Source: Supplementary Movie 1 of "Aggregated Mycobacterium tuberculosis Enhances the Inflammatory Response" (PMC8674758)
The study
The authors infect human macrophages, differentiated in culture with GM-CSF from CD14+ blood monocytes of donors, with single or aggregated Mtb (H37Rv strain), and compare how the host cells respond.

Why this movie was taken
It is the live-bacteria half of a pair; the companion movie uses heat-killed aggregates. Grey is phase contrast (transmitted light). Red is mCherry expressed by the Mtb. Green is DRAQ7, a dye that does not cross an intact cell membrane; its entry reports loss of membrane integrity, used as the sign of cell death. Single panel, 20x objective, 37°C and 5% CO2. One frame every 10 min, 144 frames; the printed clock (hh:mm) runs from 0:10 to 24:00. What the clock's zero corresponds to is not stated. Scale bar 20 µm.

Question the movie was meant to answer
Does a macrophage infected with live Mtb aggregates keep or lose its membrane integrity over 24 h, and if it changes, when?

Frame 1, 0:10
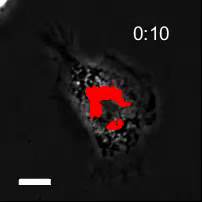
A human monocyte-derived macrophage is carrying a heavy load of live Mtb while its plasma membrane still appears intact: mCherry marks a large bacterial mass and a smaller separate clump within the cell outline, and no DRAQ7 signal is visible. The larger mass, nearly 30 µm across, curves around a smoother, rounded region that is probably the nucleus, as expected if phagosomes have been carried inward. A single transmitted-light view cannot prove that every bacterium is internalised, and the flat, saturated mCherry signal gives extent rather than bacterial number.

The macrophage looks alive and adherent. It is well spread, with thin, probably ruffling margins and a fringed extension at one end, and its granular cytoplasm is packed with what are likely vesicles, lysosomes and lipid droplets.

Macrophages normally engulf bacteria into phagosomes, then acidify and fuse these with lysosomes to kill the contents. In other work, live Mtb blocks this maturation and damages phagosomal membranes through its ESX-1 secretion system, and large aggregates can kill the host cell. The experiment now asks whether this cell contains its aggregates or succumbs. DRAQ7 binding to nuclear DNA would report the loss of membrane integrity, a late step in dying. How long ago infection occurred is unknown.

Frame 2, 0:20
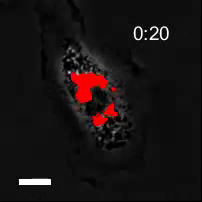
The macrophage is still alive and motile despite its bacterial load: it has polarised and pulled its contents toward the end that carried the fringed extension, where a broad, thin sheet, probably an actin-driven lamella, now spreads ahead. Granules at this front advanced by very roughly 14 µm and the nuclear region by about 10 µm, while those at the rear moved only a few micrometres. This uneven movement means the cell lengthened and narrowed, although some stage drift could add to the displacement.

The Mtb travels with the nucleus and keeps its curved arrangement around it, which supports the view that most of it is internalised. The smaller clump now appears as two patches, and a small spot lies apart from the main mass. Phagosome movement, rotation or a focus change could explain this; growth could not in 10 minutes, because Mtb takes most of a day to divide.

No clear DRAQ7 signal fills the nucleus, so the plasma membrane appears intact.

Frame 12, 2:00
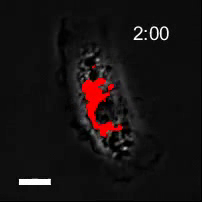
The macrophage is still alive and keeps remodelling its cytoskeleton without travelling far. It narrowed around 1:10, with one thickened, phase-bright margin that probably reflects local retraction, then spread thin, ruffle-edged sheets along the opposite flank by 1:30, and now has them at its ends. Its nucleus ended less than about 10 µm away, so the earlier polarisation has not become sustained migration. Protrusion and retraction at this pace require ATP and working actin.

The two parts of the smaller Mtb clump rejoined by 0:40, supporting movement or rotation rather than breakup. The two main masses stayed apart until at least 1:40, but now look continuous around one side of the nucleus. Motor-driven transport or squeezing by the cell probably brought them together, although overlap in projection could look the same.

The nucleus, with a dark spot that is probably a nucleolus, remains free of DRAQ7, so its membrane barrier is holding. The granules look coarser, which could mean enlarging vacuoles or a focus shift.

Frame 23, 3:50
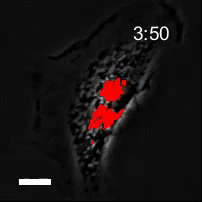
The macrophage is still alive and has spread substantially, which it could not do without working actin and adhesions. It stayed compact and oval until about 2:50, with thin sheets probing around it. It then pushed a broad, ruffle-edged lamella out from one end and flank, drawing the opposite end into a tapered tail. Its granular cytoplasm lengthened from roughly 70 to 95 µm. The opposite flank became phase-bright and concave, probably because contractile actomyosin spans the gap between adhesions there; only a small dark fold now breaks its smooth edge.

The nucleus lies against this edge, with an Mtb mass on either side. The bacterial arc separated at 3:10, was bridged at 3:20-3:30 and parted again, so the earlier joining was probably close packing or overlap of separate compartments or loosely held clumps. The total mCherry area stayed within about a tenth of its 2:00 value, so the bacteria were rearranged, with no sign of loss or growth.

The granules now look finer and more dispersed, which argues against progressive vacuolation. No clear DRAQ7 signal marks the nucleus, so its membrane still holds.

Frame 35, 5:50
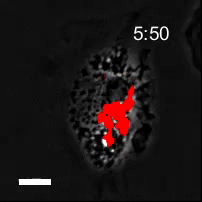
The macrophage is still alive and now also protrudes beside the Mtb, along the flank that had been pulled concave. Its tapered tail drew in by about 4:50, shortening the granular body from roughly 95 to 80 µm, while thin ruffles kept probing the opposite flank until at least 5:40. On the concave margin, brief dark folds at 4:10-4:20 were followed by straightening; lasting ruffles began around 5:30, and by 5:50 they form a new lamella. Contractile tension there has probably relaxed, letting actin-driven protrusion take over. The far rim is faint at this moment, but one frame cannot show that the cell has switched sides. A dark-rimmed oval in the lamella could be a folding ruffle or a forming macropinosome.

The two Mtb masses drew together by 4:00-4:10 and have since stayed mainly on one side of the nucleus, changing outline with a few small pieces apart. This more lasting grouping fits transport and packing near the nucleus, though overlap remains possible.

Round, dark granules are now more distinct along one flank, probably vesicles or lipid droplets spread by local flattening, though a stress response is possible. The nucleus shows no DRAQ7, so the membrane still holds.

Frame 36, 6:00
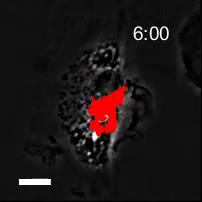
The macrophage is still alive and keeps protruding on two sides at once. The lamella beside the Mtb has widened from roughly 12 to 20 µm relative to the granular body, with new dark, curved ruffles. The nucleus, bacteria and a bright granule all shifted about 6-7 µm away from it, while its outer limit hardly moved. The neighbouring cell's margin shifted the same way, so stage drift may contribute; the widening itself points to spreading or stretching of the sheet. Dark folds on the opposite flank show that the thin, actin-driven sheet there is still active.

The dark-rimmed oval has gone, which fits a transient ruffle, though a macropinosome could have closed or moved. The Mtb's two prongs have drawn into a more compact mass beside the nucleus, probably through repacking of its compartments, although rotation could look similar.

The round granules already look finer again, which favours flattening or focus over progressive stress. The nucleus shows no clear DRAQ7, so its membrane still holds.

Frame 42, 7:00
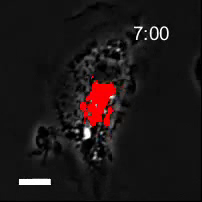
The macrophage is still alive, and its protrusions are turning over fast without settling on a direction. The lamella beside the Mtb broke into thin ruffles by 6:10, shrank to a small tuft next to the nucleus by 6:20 and was gone by 6:40, so its widening was short-lived; a smooth, phase-bright margin replaced it, probably as actomyosin tension returned. Small ruffles kept appearing along that edge, with a larger looped one near the narrow end at 6:50, and by 7:00 the edge is irregular and granular again. Meanwhile the cell spread a very thin sheet along the opposite flank and then around the nuclear end, where its folded rim now lies roughly 15-25 µm beyond the granules. A dark, folded ruffle stands out near the other end, which has narrowed.

The Mtb arm beside the nucleus withdrew by about 6:40, leaving most bacteria on one side of it. By 7:00 the far end of the mass has loosened into strands with gaps, so the packing is still reversible, although tilt or focus could contribute.

No DRAQ7 fills the nucleus, so membrane integrity still holds.

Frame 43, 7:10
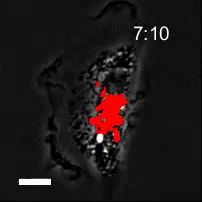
The macrophage is still alive and has expanded its actin-driven sheet along the flank away from the Mtb. A long, dark, folded rim now runs down that side, about 12-20 µm beyond the granules. The folded ruffle seen near the narrow end at 7:00 probably became part of it. Such a rim typically forms where a membrane sheet lifts and folds back, so the cell is probably probing and sampling fluid, though macropinosome closure is not visible.

The nucleus, Mtb and bright granule all shifted about 8-9 µm away from this sheet. The neighbouring cell's margin left the view in the same direction, so much of this is probably stage drift rather than migration. The Mtb-side margin is smoother, with two small looped ruffles beside it.

The Mtb mass has partly closed its gaps, while one strip remains apart and a short prong again reaches the nucleus, consistent with reversible packing or tilt. The nucleus shows no DRAQ7, so membrane integrity holds.

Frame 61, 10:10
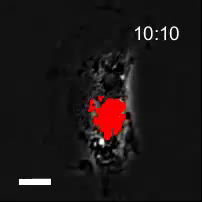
The macrophage is still alive and keeps cycling between protrusion and retraction. On the flank away from the Mtb, it threw out a broad fan by 7:40, carried scattered folds at 8:40 and formed further long rims at 9:40 and 10:00. That rim has now faded. The Mtb-side margin, often smooth and phase-bright and so probably under actomyosin tension, was broken by brief bursts of ruffling: a bump at 8:20, large folded lobes reaching roughly 20-30 µm out at 8:50-9:00, and a row of small ruffles at 9:40. The granular body has shortened from roughly 82 to 70 µm and narrowed, suggesting partial contraction, although softer focus may hide its thin edges and granules.

The Mtb mass extended two prongs away from the nucleus around 9:10, then packed into a rounder mass about 20 by 26 µm, with small pieces apart. This is probably more compartment repacking, not demonstrable growth.

A rounded, phase-bright neighbour with DRAQ7 signal appeared at 8:10 only and was gone by 8:20, probably a detached dead cell drifting past. It shows that the dye can report membrane loss here, making the DRAQ7-free nucleus of this macrophage stronger evidence that its membrane holds.

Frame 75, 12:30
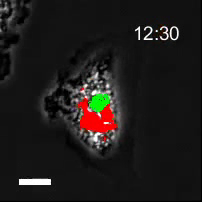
The macrophage's plasma membrane is now letting DRAQ7 through, the sign of death used here, but the cell has not stopped moving. The nucleus is clear at 11:40, carries a few specks at 11:50, and fills progressively over about 40 min, through 12:00 and 12:10, until almost complete at 12:30. Such a steady rise is real entry rather than flicker. It suggests influx through limited damage more than one sudden rupture, although the thresholded signal gives area, not dye amount.

The cell body changed at the same time. Broad, folded actin sheets still spread at 11:20; by 11:50-12:00 they had drawn in, and the granules turned brighter and coarser, probably as the cell contracted and thickened. A dark, folded margin nevertheless reappeared along one flank at 12:10-12:20 and is a lobed mass by 12:30, probably a ruffle or blebs.

The nucleus stays in one piece and no apoptotic fragmentation preceded dye entry, which favours a lytic death. In other work, membrane damage by Mtb's ESX-1 system triggers gasdermin D-mediated pyroptosis of human macrophages (PMC7210277), but the movie does not report which pathway acts. The Mtb mass, cupped around the nucleus, stays in the cell; its mCherry does not prove viability.

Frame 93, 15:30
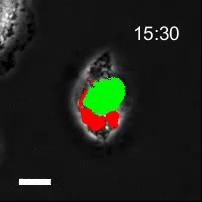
The macrophage now completes a death that came in two stages. Until 14:00 it still behaved partly like a living cell: the lobed mass withdrew by 13:00, so it was probably a retracting ruffle; the body narrowed to about 25 µm and its granules brightened, probably through contraction; and another folded protrusion appeared at 14:00. The DRAQ7-filled nucleus stayed about 12 µm across, so it had not yet swollen.

Between 14:00 and 14:30 the barrier apparently failed fully. Bright granules dimmed by 14:10 and largely vanished by 14:20, probably as contents leaked and vesicles ruptured, and internal movement stopped by 14:30. In other work on Mtb-infected macrophages, movement usually stops as DRAQ7 enters (PMC5319838); here it stopped about 2.5 h later. DRAQ7 signal then grew from 14:20 to roughly 26 by 23 µm while the cell's outline widened to about 34 µm with pale margins. Nuclear swelling or chromatin decondensation may contribute, but glow from a saturated signal could exaggerate its size.

The Mtb mass, already cleft, split by 14:30, then kept nearly the same arrangement, as expected once cellular transport stops. Its smaller mCherry area need not mean loss, since the DRAQ7 signal may cover part of it.

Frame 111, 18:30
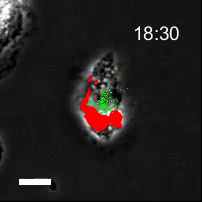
The dead macrophage is now losing its DNA. DRAQ7 fills the swollen nucleus and reaches its largest extent at 16:10, but by 16:20 the signal has broken into a core and a diffuse plume, which extends several micrometres beyond the previous nuclear edge on the flank away from the bacterial arm. The nuclear envelope has probably ruptured and let decondensed chromatin spill out; in neutrophils, chromatin swelling drives such a release (PMC6138659). The plume has mostly faded by 17:10 and the core more slowly, to sparse speckles by 18:30, as expected if DNA disperses and nucleases digest it. Dye bleaching or focus alone would not explain the abrupt change of shape. The fading therefore does not mean recovery, and it supports real nuclear swelling earlier.

The corpse keeps its tapered outline, with coarse bright granules at one end, probably leftover vesicles. The Mtb stays beside the nuclear remnant. Its arm and lobes look larger mainly because DRAQ7 no longer covers them. In other work Mtb grows in dead macrophages (PMC5319838), but growth is not demonstrable here. Free Mtb clumps about 7-12 µm across drift past at 17:00-18:00; similar ones had appeared since 12:20, and none is seen to leave this corpse.

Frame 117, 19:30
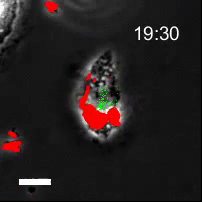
The dead macrophage is slowly losing what remains of its DNA, while the Mtb mass stays where it was. The DRAQ7 speckles thin out, first beside the bacterial arm, leaving a small cluster against the main mass. This gradual loss fits continued nuclease digestion and dispersal, though bleaching may now add to it. The corpse and its bacteria keep their arrangement apart from a shared shift of about 1-2 µm, so no growth or release from this cell is visible.

Free Mtb clumps, roughly 5-13 µm across, pass outside the macrophage again from 18:40 onward, now often two or three at a time. Mtb has no flagella, so their changes of place and shape between frames probably reflect passive drift or tumbling of loose clumps; an unlabelled particle wanders too. They may come from other lysed cells or never have been engulfed, and none touches this corpse. Out-of-focus rings at 19:20-19:30 show that a larger body, probably a detached cell or clump, is also floating above the cell layer nearby.

The neighbouring cell's margin moves back and forth without visible DRAQ7, suggesting it is still alive.

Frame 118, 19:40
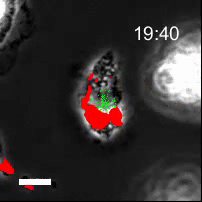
The dead macrophage itself barely changes: the corpse and its Mtb keep their arrangement apart from a shared shift of 1-2 µm. A few DRAQ7 specks reappear beside the bacterial arm, so the earlier thinning there was partly flicker near the display threshold. The remaining DNA is weak but not measurably lost in these 10 minutes.

The surroundings are more active. A very phase-bright, rounded body, at least 28 µm across, has come into view about 20 µm from the corpse, and a blurred, ringed one lies farther off. One of them may be the floating body whose out-of-focus rings hung at the corpse's tapered end 10-20 minutes ago. This fits drifting, detached cells or clumps better than crawling. The absence of DRAQ7 or mCherry may mean they are intact and uninfected, but they lie partly out of focus, so weak signal could be missed.

The neighbouring macrophage has spread a thin, dark-edged sheet by roughly 8-10 µm, strengthening the case that it is alive. The free Mtb clumps have again changed place; one now borders a pale margin, perhaps another cell, though engulfment cannot be seen.

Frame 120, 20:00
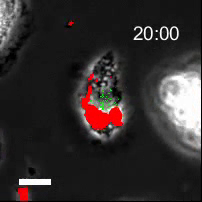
The dead macrophage stays inert while live cells and loose material move around it. The corpse and its Mtb keep their shape and place, as expected without a working cytoskeleton. The DRAQ7 specks look somewhat sparser, especially against the main bacterial mass, which suits continued DNA loss, though the change barely exceeds their flicker.

The neighbouring macrophage's granular cytoplasm has flowed into its recently spread sheet, replacing the smooth, phase-bright margin behind it. Probably it is flattening by advancing its body behind actin-driven protrusion; no DRAQ7 is visible in it.

The phase-bright body has stayed nearby, shifting and turning, and now shows over 40 µm of lobed outline. It is therefore more likely a loose clump of rounded cells, or perhaps one very large cell, than a single ordinary rounded macrophage.

The Mtb clump beside the pale margin was gone by 19:50, so stable capture there is unlikely. Two other free clumps appear at 20:00, consistent with drift.

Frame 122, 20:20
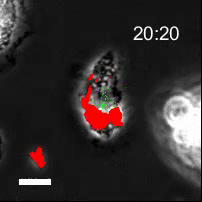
The dead macrophage stays inert: its outline, vesicle remnants and Mtb mass all hold their places. The DRAQ7 specks are similar at 20:10, then thin over the upper nuclear remnant by 20:20, leaving a small cluster against the bacteria. This fits slow DNA loss but barely exceeds their flicker.

The neighbouring macrophage has partly withdrawn its sheet, leaving one pointed, dark-edged projection and a smooth grey margin beside its granules. Its forward flow was therefore probably part of another protrusion-retraction cycle, needing working actomyosin; no DRAQ7 is visible in it.

The phase-bright body shifted about 11-12 µm by 20:10, then only about 2 µm. One round lobe, roughly 15-17 µm wide, now stands out with dark internal structure, favouring a loose clump of rounded cells, though a large bleb is possible.

The small free Mtb clump near the neighbour is gone by 20:10, and one about 10 by 14 µm appears apart from the corpse by 20:20. Such rapid turnover points to drift rather than growth or release from this cell.

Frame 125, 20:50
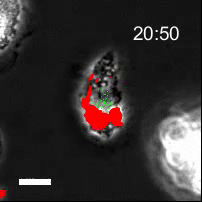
The dead macrophage remains inert: its outline, vesicle remnants and Mtb mass hold their places. The DRAQ7 specks have not thinned further and again spread along the border with the bacteria, so the loss suggested at 20:20 was mostly flicker. Any remaining DNA loss is now too slow to resolve over half an hour.

The phase-bright body barely moved until 20:30, then shifted about 4 µm and a further 9 µm by 20:50. Its two round lobes kept their spacing as they moved, so they belong to one object. This fits a loosely attached clump of rounded cells carried by drift; it stays free of visible DRAQ7, although defocus limits that reading.

The neighbouring macrophage is still remodelling: its granules reach a beaded margin, and a thin sheet with a curved dark rim now lies beyond, probably a renewed actin-driven protrusion.

The free Mtb clump drifted about 30 µm by 20:30, left view, and it or another now sits at the field's edge, so release from this corpse remains unsupported.

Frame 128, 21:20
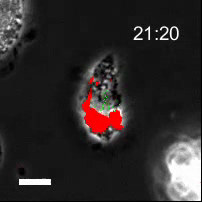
The dead macrophage remains inert: its outline, vesicle remnants and Mtb mass share a shift of about 2 µm without rearranging. The DRAQ7 specks gather over the nuclear remnant at 21:00 and 21:10, then look sparser at 21:20. As before, this is within their flicker, so no further DNA loss can be claimed.

The phase-bright body moved about 15 µm overall, in steps of roughly 5-8 µm, mostly along one heading away from the corpse. Its two round lobes, about 16 µm apart at 20:50, are now nearer 20 µm. This suits a loosely attached clump that is drifting and turning, although steady crawling by one of its cells is not excluded.

The neighbouring macrophage remains active: its bright centre has dimmed to evenly granular cytoplasm, probably through flattening, and dark folds have replaced the curved rim of its sheet. It shows no DRAQ7.

The free Mtb clump flickers in and out at the field's edge, consistent with drift.

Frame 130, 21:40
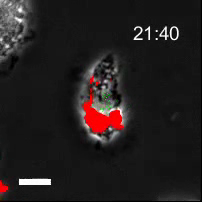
The dead macrophage remains inert, and only its surroundings move. Its outline, vesicle remnants and main Mtb mass hold their places, while the DRAQ7 specks vary within their usual flicker. The bacterial arm looks 1-2 µm thinner where it meets the main mass at 21:40. One frame cannot separate a slight loosening from flicker in the thresholded mCherry signal.

The phase-bright body, probably a loose clump of rounded cells, moved about 20 µm by 21:30 and a similar distance by 21:40, leaving only its halo in view. At roughly 2 µm per minute it is faster than macrophages usually crawl, so this weakens the crawling alternative left open at 21:20 and favours drift.

A free Mtb clump about 10 by 13 µm appeared by 21:30, then shifted at least 13 µm to the field's edge, also fitting drift rather than release from this corpse.

The neighbouring macrophage is alive: its granular margin advanced roughly 3 µm and its dark folds rearranged, probably more actin-driven spreading, without visible DRAQ7.

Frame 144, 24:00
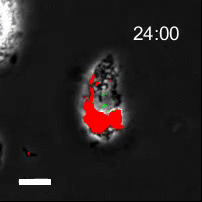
The dead macrophage stays inert to the end: its outline and vesicle remnants keep their places. The faint DRAQ7 specks flicker, nearly vanishing at 22:50 and returning by 23:10, but their hourly average falls to roughly half of its 21:00-22:00 level by the final hour, so slow DNA loss or bleaching continues.

The bacterial arm is thicker again by 21:50, which makes its thinning at 21:40 threshold flicker. Its base ends about 2 µm nearer the nuclear remnant. The main Mtb mass has crept up in mCherry area, by about a tenth since around 19:00. That is compatible with growth in a corpse, where other work found a doubling time near 21-25 h (PMC5319838), but focus or brightness could produce so small a change.

The neighbouring macrophage kept remodelling: dark ruffles lined its margin at 22:50, then gave way to a granular edge as its centre became intensely phase-bright, probably through retraction and thickening. An mCherry spot lies over it at 22:30 and 22:50, so it may carry Mtb too, but it shows no DRAQ7. One small free Mtb clump shifted by up to about 9 µm, then stayed put from about 23:10, probably stuck to the substrate.

Overall, the infected macrophage held its membrane until about 11:50 on this clock, apparently failed fully by 14:30 and never recovered. One cell cannot show that Mtb caused this.

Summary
A human macrophage carries clumps of live Mtb, probably mostly inside phagosomes packed beside its nucleus. For nearly 12 h on the movie's clock it behaves as a living cell: actin-driven sheets spread and retract on changing sides, while the bacterial masses join, part and regroup, probably through transport and squeezing by the cell. DRAQ7 first specks the nucleus at 11:50 and fills it progressively by 12:30, as the cell draws in its sheets and turns phase-bright. The cell still ruffles and narrows until about 14:00, so this first leak was probably limited. Between 14:00 and 14:30 bright granules largely vanish and internal movement stops, then the cell widens, as expected if the barrier fails completely. The DRAQ7-marked nucleus appears to swell until 16:10. By 16:20 its signal breaks into a core and plume, probably because DNA spills out, and it fades to specks by 18:30. The Mtb mass stays in the inert corpse to 24:00; its area rises by only about a tenth, compatible with slow growth but not proof of it. A neighbouring macrophage keeps remodelling.

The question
This infected macrophage loses its membrane integrity. The movie answers the question clearly for one cell. The nucleus lacks DRAQ7 from 0:10 through 11:40, shows its first specks at 11:50 and is filled by 12:30, so dye entry begins just before 12 h on the clock. Apparent full failure follows between 14:00 and 14:30, and the large signal at 15:30 confirms it. The sparse signal at 20:00 and 24:00 probably reflects loss of stainable DNA, not recovery. Time since infection is unknown because the clock's zero is unstated. The single cell in the heat-killed companion movie keeps its nucleus free of DRAQ7 for the whole 24 h, which fits a need for live bacteria, but one cell of each kind cannot establish that or show that Mtb caused the death; uninfected controls and many cells are needed.

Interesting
1. Internal movement stops about 2.5 h after DRAQ7 first enters (11:50 to 14:20-14:30), whereas in other work on Mtb-infected macrophages the two usually coincide (PMC5319838). The cell may leak slowly through pores while membrane repair delays lysis; ESCRT-mediated repair opposes Mtb-induced pyroptosis in other work (PMC7210277). Confidence in the delay is high, in the mechanism low. Imaging every minute with calcium and ESCRT-III reporters, while blocking gasdermin D or repair, would test this.

2. The dead nucleus loses most of its DRAQ7 signal within about 2.5 h (16:10-18:30). DNA may escape and be digested, so a late endpoint count could miss dead cells. I am confident of the loss, moderately so of the cause; bleaching may contribute. A histone-tagged reporter, reduced illumination and nuclease inhibition would separate these.

3. The Mtb mass remains cohesive in the corpse for over 9 h. In other work Mtb grows as a clump in dead macrophages, and macrophages that take up such corpses often die (PMC5319838). Bacterial cords or cell debris may hold the mass together and present the next phagocyte with one large dose. Confidence in cohesion is high; growth and onward transfer are not shown here. Longer imaging with growth reporters and fresh macrophages would test this.

